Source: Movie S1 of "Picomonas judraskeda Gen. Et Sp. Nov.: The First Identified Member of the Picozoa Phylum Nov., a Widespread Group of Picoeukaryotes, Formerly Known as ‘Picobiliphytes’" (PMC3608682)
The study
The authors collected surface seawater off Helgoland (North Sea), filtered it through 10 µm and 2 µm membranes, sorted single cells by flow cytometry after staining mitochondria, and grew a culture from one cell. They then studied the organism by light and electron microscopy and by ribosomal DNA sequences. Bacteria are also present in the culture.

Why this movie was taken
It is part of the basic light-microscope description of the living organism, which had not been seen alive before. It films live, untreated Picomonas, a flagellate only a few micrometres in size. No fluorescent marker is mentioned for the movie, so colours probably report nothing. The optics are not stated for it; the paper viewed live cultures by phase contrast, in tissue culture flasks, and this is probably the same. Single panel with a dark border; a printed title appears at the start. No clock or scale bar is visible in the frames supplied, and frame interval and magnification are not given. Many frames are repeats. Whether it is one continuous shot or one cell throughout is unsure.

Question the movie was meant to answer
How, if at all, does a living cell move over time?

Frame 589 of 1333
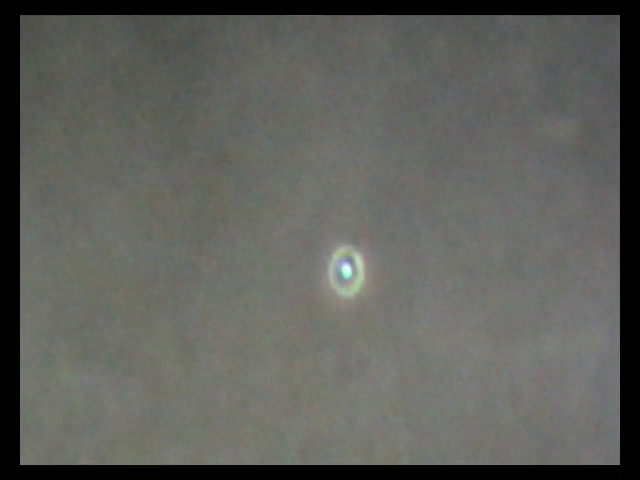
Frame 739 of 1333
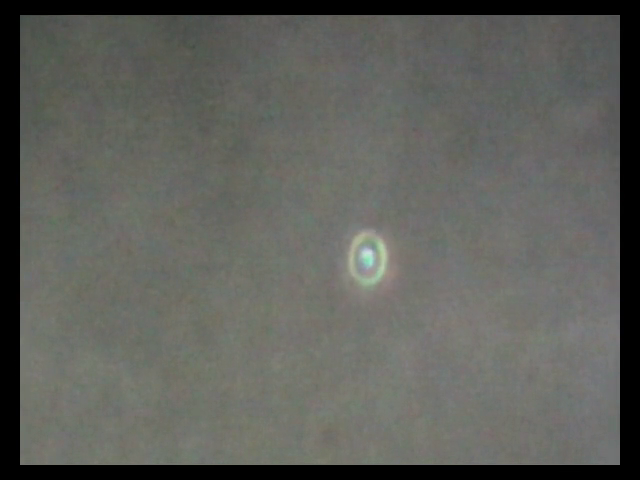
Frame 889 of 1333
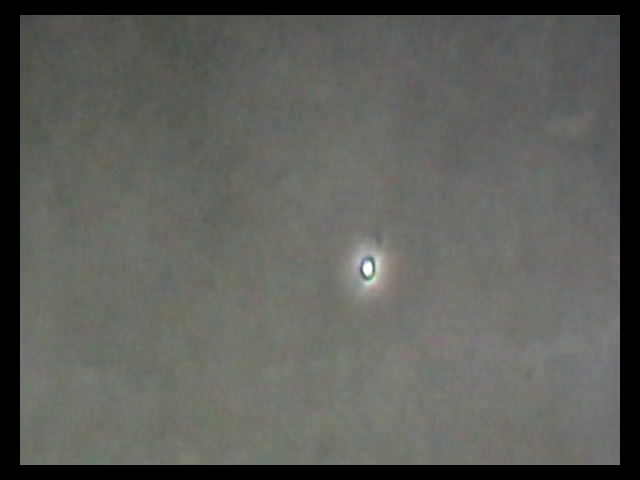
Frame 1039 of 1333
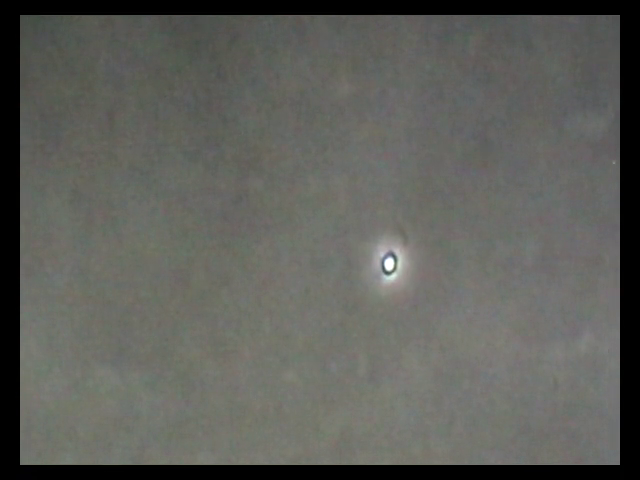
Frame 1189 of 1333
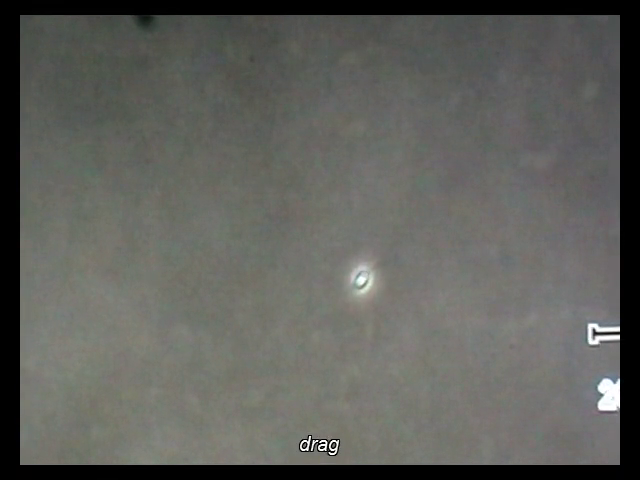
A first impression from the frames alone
Jump and drag look like one timed, stereotyped programme, with flight as an optional ending. Seen: the two rounds match closely. Each has a jump of about one body length, then a wait (about 478-499 and 1135-1150), then a reversed drag of about five body lengths lasting about 54 and 56 displayed frames (about 499-553 and 1150-1206). A long rest separates the rounds, and only the second ends in flight. Known: viscosity stops a cell this small almost at once, so the drag needs sustained thrust. Inference: similar drag length and duration suggest an internally timed motor state triggered by or with the jump, and a separate decision to flee. The wait varies more than the drag, though both are read from sparse frames. One cell and two rounds cannot exclude coincidence, and playback speed is assumed equal in both rounds.

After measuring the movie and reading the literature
Tiny swimmer repeats a jump-then-drag move
One filmed Picomonas cell twice made a jump, a short pause and a slow reverse drag of similar duration, and shot away only after the second, which is the behaviour the authors themselves described and named the organism after.

What this movie cannot test comes first. It has two rounds from one cell, no flagella resolved and no sample particle as a fixed mark. It cannot show an internal timer, a jump that triggers the drag, or a separate decision to flee.

What is seen: in 2 of 2 rounds the cell leaves rest with a very quick short jump, holds nearly still, then backs slowly away past its start. In 1 of 2 it then rests briefly and shoots off.

The first reader's sequence is right, but its measurements needed repair. The view pans to keep the cell in frame and zooms out by 27% across the second jump; the scale bar shrinks in step with the background. After correcting shift and zoom, the cell stays within 3-4 px (s.d.) through the long rest, and the two jumps and drags stand out.

The drags last about 54 and 51 slow frames. They cover 110 and 95 px, roughly six body lengths, nearly opposite to jumps of 19 and 25 px. Bar-relative distance for the second drag is 94 px. Slow motion is 2.50 times slower around round 2; the opening real-speed section is that same round.

I then varied fit windows and used other background frames as reference. Lengths held: 109-112 px against 95-96 px. Durations were less firm: 53-57 against 44-51 frames with the main reference, and 43-58 for round 1 with local ones. So the durations are similar, but equality is not shown. The holds, about 21 and 17 frames, differ by no more than sampling and the drags do, so a more variable wait is not supported. The cell also drifts by 2-6 px during the holds.

Sustained motion at this size needs continuing thrust or flow (established physics). Similar duration with different length leans slightly towards a timed state over a distance limit, but chance, and movement in depth, remain open.

The source paper already reports the behaviour: a stereotypic jump, a reverse drag of about 2 s and four cell lengths, two to five cycles, then 'skedaddle'. The species name encodes it. Left over are the per-round numbers and a short hold where the paper says 'immediately'. Figures 2, 4 and 5 show anatomy and both other movies are animations, so there is no repeat. Nearest other case opened: run-stop-shock motility in Pyramimonas, with real transition statistics.

Verdict: a real behaviour, already in print; the timer idea is untested.

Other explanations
1. Camera pan or zoom makes the moves: rejected for their existence, since they remain against background and bar; but pan and zoom did make raw lengths look alike. Under 5%.
2. Chance similarity of two durations drawn from a broad spread: not excluded with n = 2; about 40%.
3. Drag ends at a distance or tether limit: projected lengths differ by about 16% in every local-reference test, mildly against, but motion in depth could explain that; about 20%.
4. Stage jerks or bulk flow: the background marks and bar may belong to the optics or display, so they would not show stage motion, and no sample particle was tracked. The cell tilts or changes outline during drags, which favours cell movement; about 5%.
5. One clip reused for both rounds: rejected; drag vectors are (-29,106) and (-69,65).
(2 and 3 compete with the timer, not with the existence of the cycle.)

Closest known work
Nearest: PMC3608682 (source, opened): same movie, organism, pattern, drag duration and cycle count. What is left as new is only a per-round measurement and a short hold where the paper says 'immediately'.
PMC7616082 (opened): run-stop-shock in Pyramimonas octopus; same kind of stereotyped, spontaneous start from rest (stop-shock-run), with transition rates from 233 cells; differs in organism, eight flagella and shocks under 100 ms.
PMC9683786 (opened): three-state motility in Chlamydomonas and P. octopus over long times; different organisms.
PMC11373171 (opened): passages found describe Picomonas structure and ecology, no movement. PMC8599508 (opened): no match for motility words.
Search was limited to titles and abstracts in the open set.

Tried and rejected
Registration without scale failed at 436-535 and after 1095 because of the zoom; a check returned no output and a check had a coding error; redone in 13 and 23. Narrow bootstrap intervals proved too optimistic: changing windows and reference widened durations. My earlier statement that durations agree within error is withdrawn. Real-speed section as a third event: rejected. Absolute µm from the bar: its right end was not seen in the frames viewed. Seconds: file frame rate not available. Sample-particle reference: none tracked.

